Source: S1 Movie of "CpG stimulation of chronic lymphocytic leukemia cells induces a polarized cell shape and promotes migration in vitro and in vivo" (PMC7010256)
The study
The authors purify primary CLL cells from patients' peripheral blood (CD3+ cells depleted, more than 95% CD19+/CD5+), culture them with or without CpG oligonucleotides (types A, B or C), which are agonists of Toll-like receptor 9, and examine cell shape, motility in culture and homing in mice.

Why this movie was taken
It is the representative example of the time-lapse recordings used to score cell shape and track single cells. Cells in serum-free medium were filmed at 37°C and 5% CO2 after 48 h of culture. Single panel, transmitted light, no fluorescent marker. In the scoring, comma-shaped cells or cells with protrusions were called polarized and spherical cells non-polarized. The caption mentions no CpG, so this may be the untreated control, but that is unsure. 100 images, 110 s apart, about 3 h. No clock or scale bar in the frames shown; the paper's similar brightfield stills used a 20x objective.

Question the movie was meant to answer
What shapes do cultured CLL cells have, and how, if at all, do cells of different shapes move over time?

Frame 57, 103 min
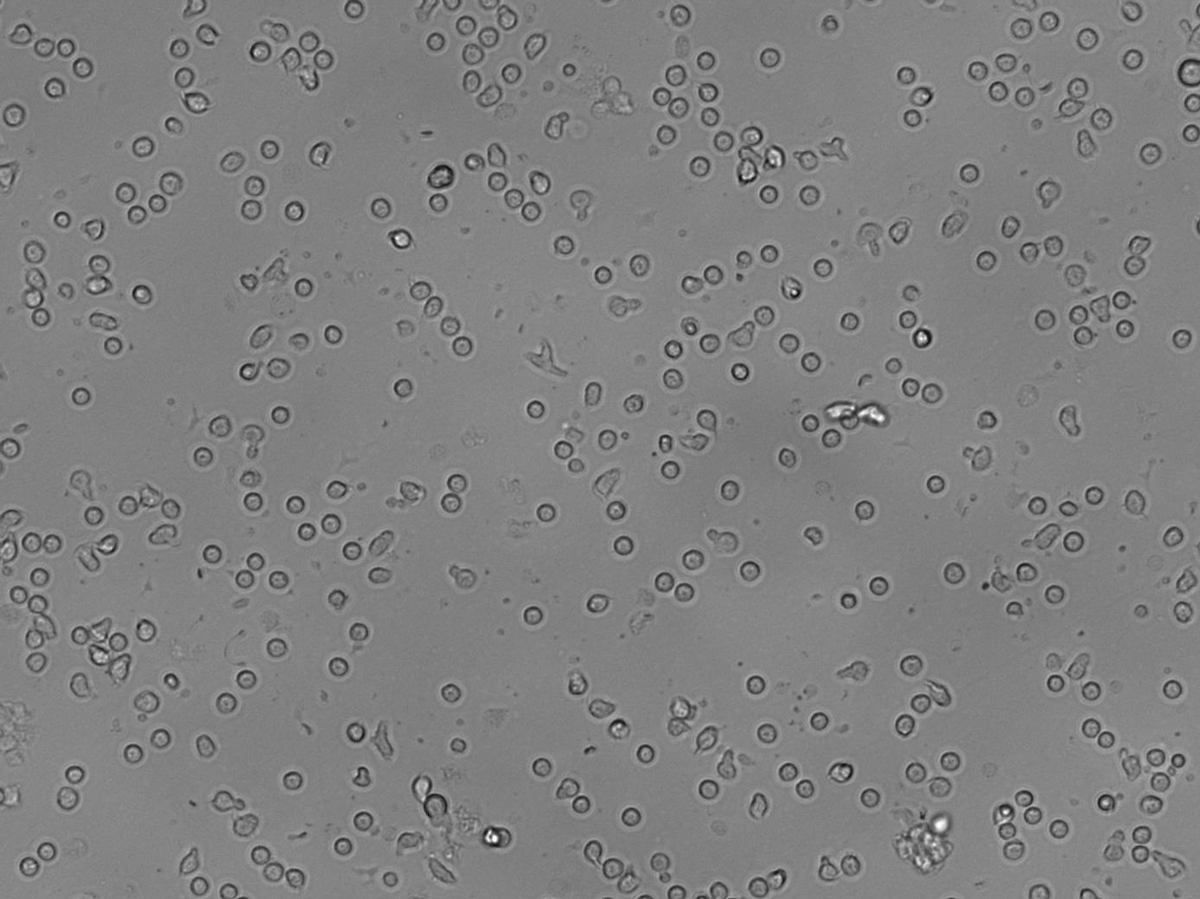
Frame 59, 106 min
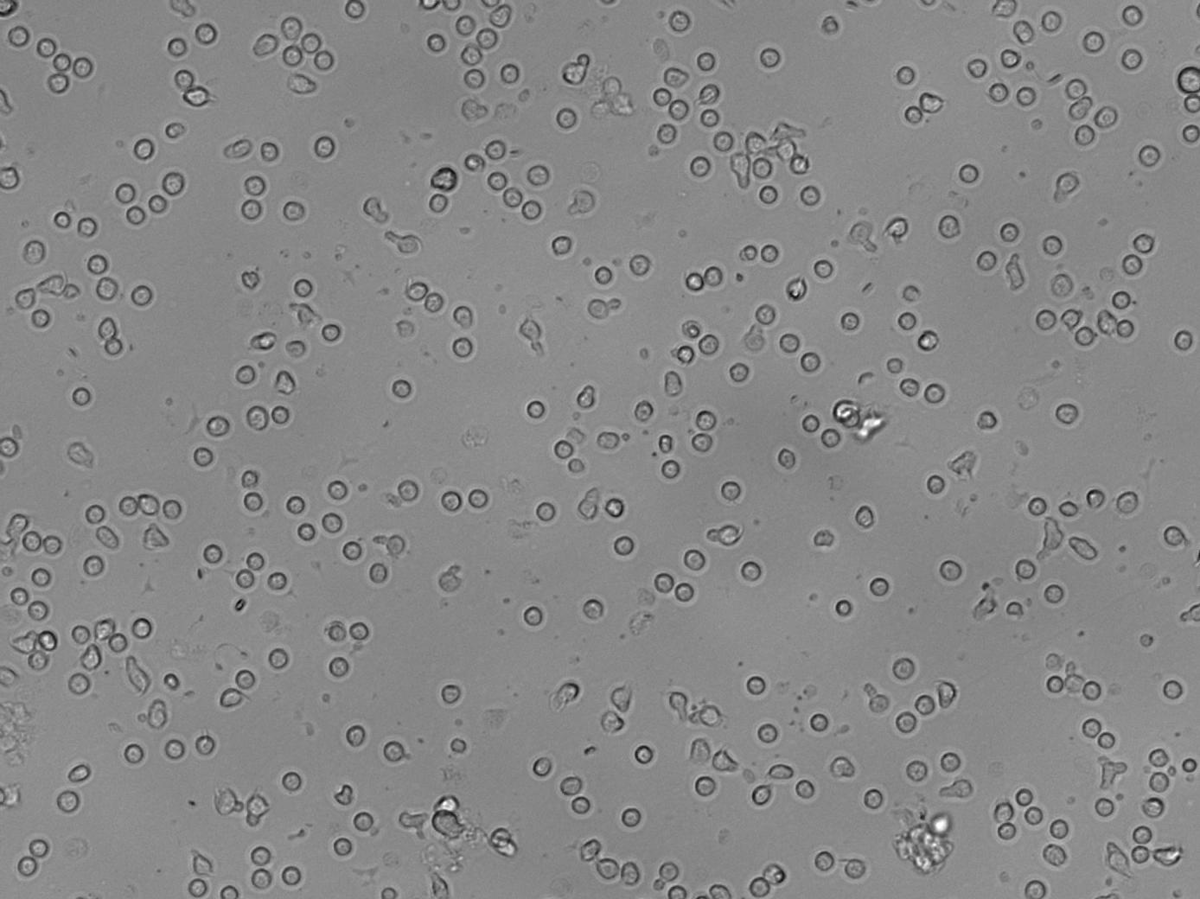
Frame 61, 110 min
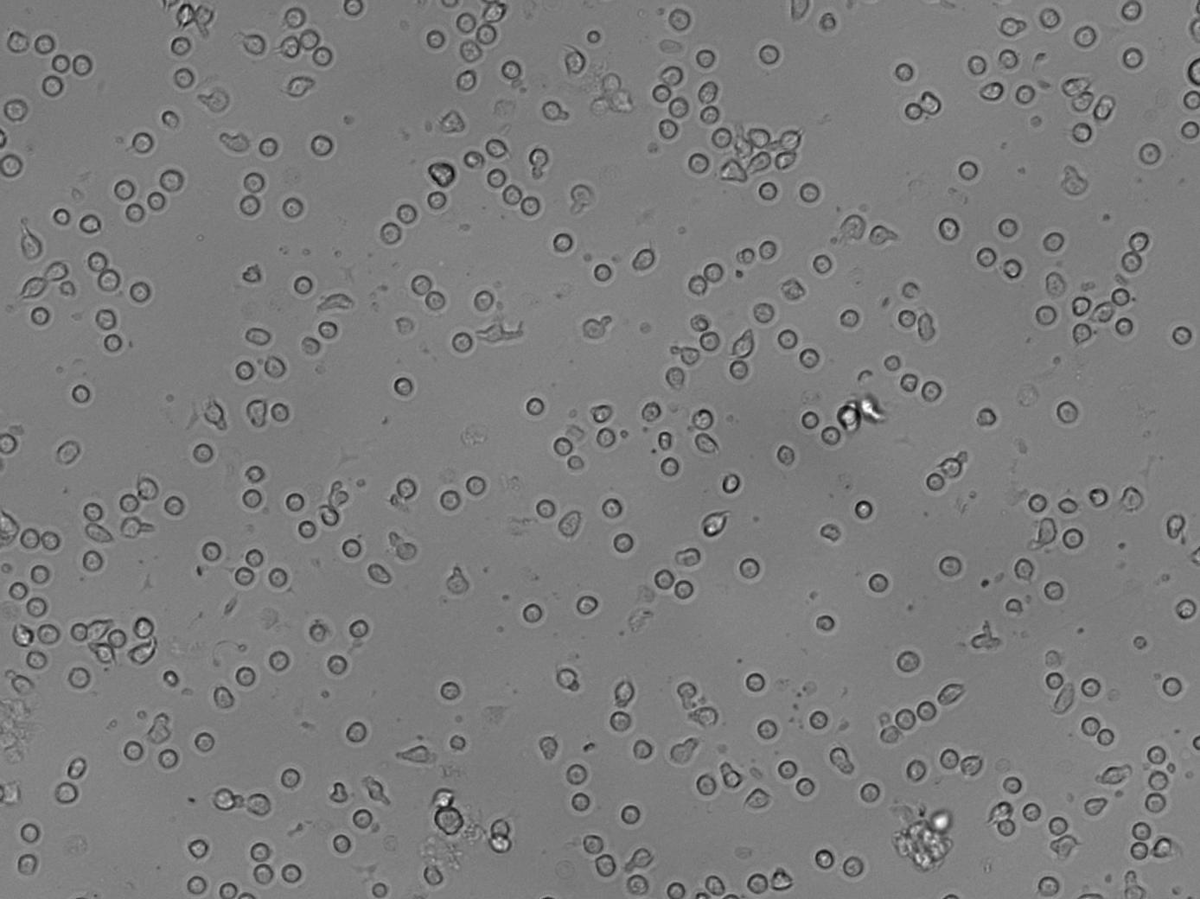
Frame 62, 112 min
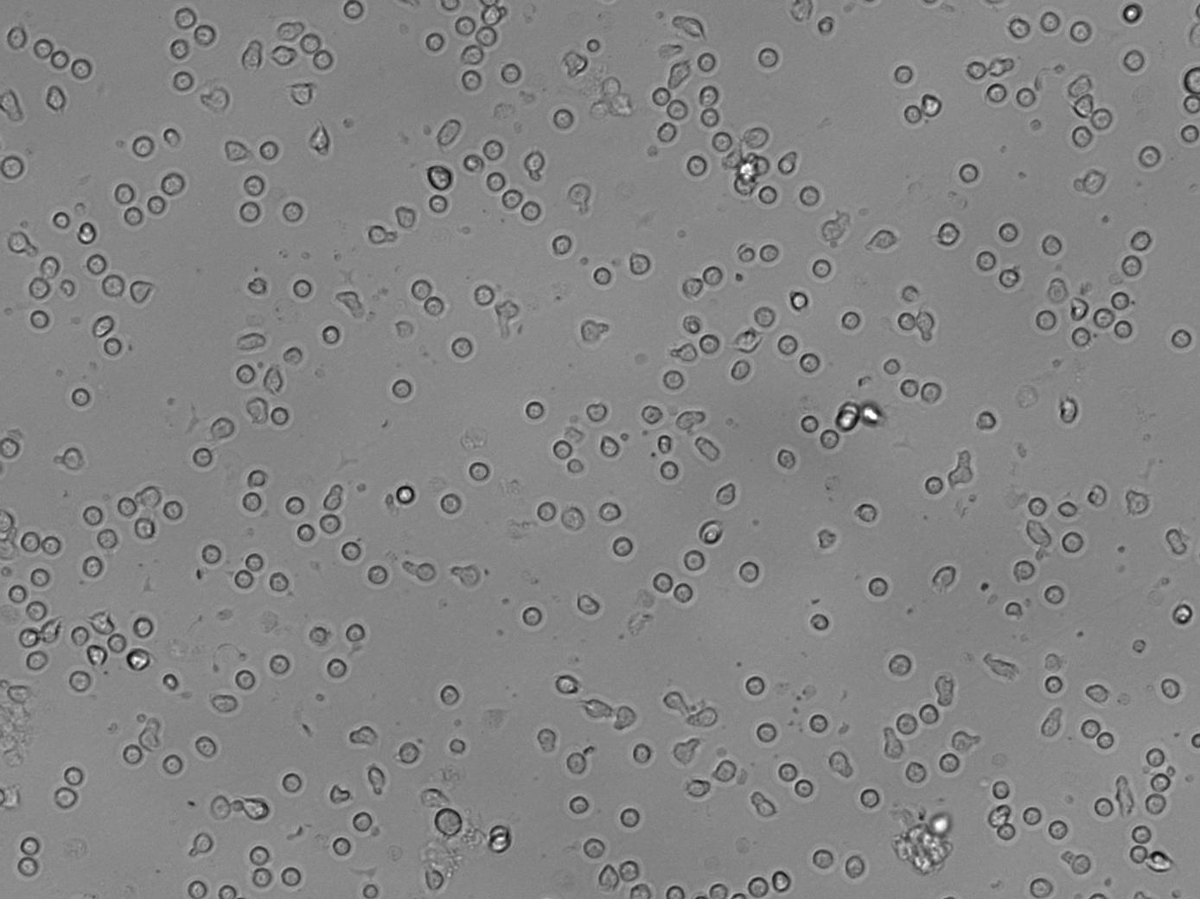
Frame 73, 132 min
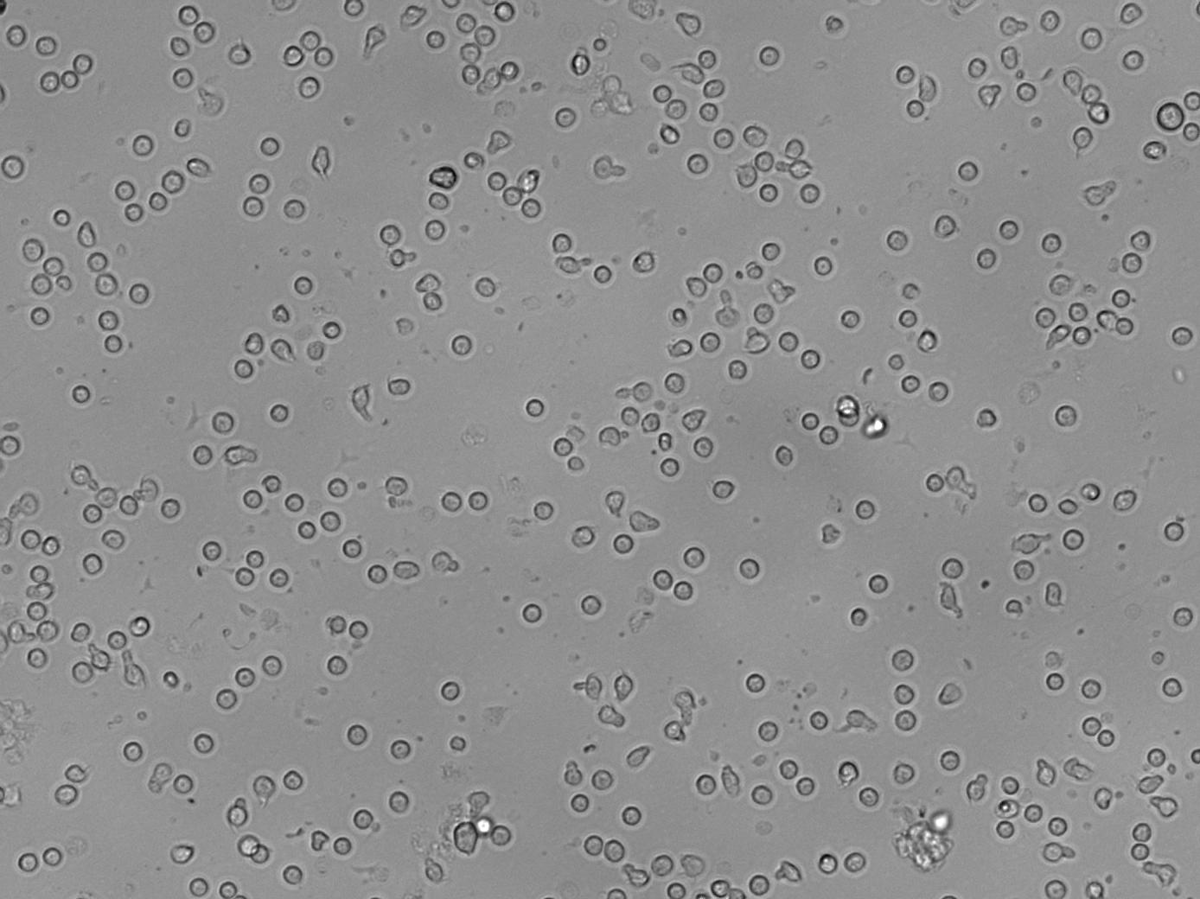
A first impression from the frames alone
A round cell works its way around a stationary partner and parks on its far side. Frames: until about 103 min one sphere sits above its partner. By 106 min it is at the partner's side. It shifts up, returns to the side by about 128-134 min, seems to drift up to two diameters away near 139-141 min, and settles at the partner's lower side by about 145-150 min, where it stays to the end. It looks round in the sampled views and the partner hardly moves. The notes describe only parts of this path. Known: rounded lymphocytes normally do not crawl. Inference: the cell may creep on small basal protrusions hidden under the body, be linked to its partner by a fine tether, or polarize briefly between samples. Neighbours staying in place argues against flow. Identity across the 134-139 min gap is likely but not certain.

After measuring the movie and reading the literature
A loose round leukemia cell drifts past another
A round leukemia cell that seems to walk around a stationary neighbour is real and is one cell throughout, but its steps match those of pale, featureless debris-like discs in the same dish and the size expected from random thermal jostling, apart from a pause beside the neighbour and a final firm stop.

The first reader saw a round leukemia cell pass from above a stationary partner to its lower right. That is real and is one cell, followed in 100 of 100 frames. It came in from the upper left, sat beside the partner in frames 18-51, left, wandered on the right, and stopped at frame 81. It did not crawl along the partner: touching cells are about 21 px apart, but this one strays to 52 and 49 px and parks at 35 px.

First, what could not be shown. No fixed cells or inhibitor are available, and the underside of the cell is unseen. Persistence at 110 s does not separate crawling from drifting: 13 elongated mobile tracks scatter like 13 round ones. And the cell's arrival in frames 1-17 is too straight for a random walk.

What favours passive motion is size of step. A round cell that has not stuck to the dish is jostled by water molecules; theory gives 8-12 px per frame for such a sphere, and this cell makes 10.3 px in frames 51-80. The dish has a natural comparison: pale, featureless discs, probably cell remnants. Their 16 tracks step a median 10.2 px, and frame shuffling yields none by chance. The disc next to the pair moves as much but independently, which speaks against shared flow. The cell's steps are no longer when it is oval. In the field 209 round runs are stuck and 25 mobile, so this cell belongs to a loose minority. Of its 21 free runs, 5 are straighter than chance allows at the 5% level, so some flow or active push is possible.

Attachment is the biology left over. In frames 18-51 the cell jitters within about 1 um of a point, equally in all directions, so whether partner or dish holds it is undecided. Arrest follows a brief elongation, yet across the movie only 7 of 25 arrests have such a change, against 35 of 304 moving windows: a hint at most.

The paper plots about 0.75 um/min for round cells and nearly 2 for polarized ones, and I found no mention of passive motion. My inference is a caution: at this frame rate and scale, passive drift alone would give this cell about 1.9 um/min while loose and 1.0 while held. Round-cell speed need not mean migration. Brownian-like, floating and attached B cells are already described.

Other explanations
1) Active motion of a round-looking cell on hidden basal protrusions, about 12%. For: brief deformations at frames 63 and 80; straight early run; 5 of 21 free round runs too straight; the paper finds 5-13% of control cells spherical but with polarized surface antigens. Against: steps unrelated to shape and no larger than those of discs. Basal face unseen.
2) Tether to the partner as cause of the whole path, about 3%. For: frames 18-51 are bounded, step correlation -0.57. Against: not bounded in 51-80. Tested: in the hold, jitter is equal radially and tangentially (SD 2.6 and 2.8 px) and not clearly coupled to the partner (r -0.28 and 0.21; partner SD 0.6 px), so partner or dish as anchor is undecided.
3) Flow or slow drift as main cause, about 8%. For: discs and cell share a small downward trend and slight persistence. Against: loose round cells show a common drift of at most about 0.5-1 px/frame; neighbours' step directions are uncorrelated; local estimates are few.
4) Brief polarization between frames, about 2%. Oval shapes occur, but round-only steps are nearly as long.
5) Two cells exchanging places: excluded by frame-by-frame tracking.

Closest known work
Nearest: PMC5895587 (passages opened). Same: B lymphocytes tracked singly in bright field, heterogeneous diffusivity, Brownian-like walks on fibronectin, sustained attachment that prevents displacement. Differs: migrating cells on coated matrix, 5-30 s imaging, no passive-disc comparison seen. What is left as new: one CLL cell shown in sequence as loose, held, loose and stuck, and the disc comparison.
PMC8880896 (passages opened): model naming floating, stepping and pivoting B cells after that study; propulsion-based.
PMC7010256 (source): reports low non-zero motility of round cells, without a passive comparison.
PMC9763939 (passages opened): CLL cells confined to avoid medium shear on non-adherent cells; two mantle cell lymphoma lines oscillate around one spot.
PMC7349263 (one passage opened): rounded ALL cells tracked; nothing on passive motion seen.
PMC5491521 (abstract opening only): tethered Brownian bacteria becoming firmly attached. PMC12148041 (abstract opening only): random-walk swimming by deformation in fly cells; differs, as steps here do not follow shape.

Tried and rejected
Rejected: cell swap, rolling orbit in contact, stage jitter. Small or not found: common flow and shape-dependent steps. Positive and negative controls: 209 stuck round runs have MSD 1-2 px2, so tracking noise cannot mimic the motion; 16 of 19 intermediate runs are confined by the same measure. Failed control: the elongated-cell comparison did not show more persistence than round cells at 110 s. A looser disc detector gave 52 mobile tracks of 71, not used because chance linking was unchecked; the stricter version had 0 chance tracks. Papers on passive diffusion of rounded lymphocytes were sought and not found.

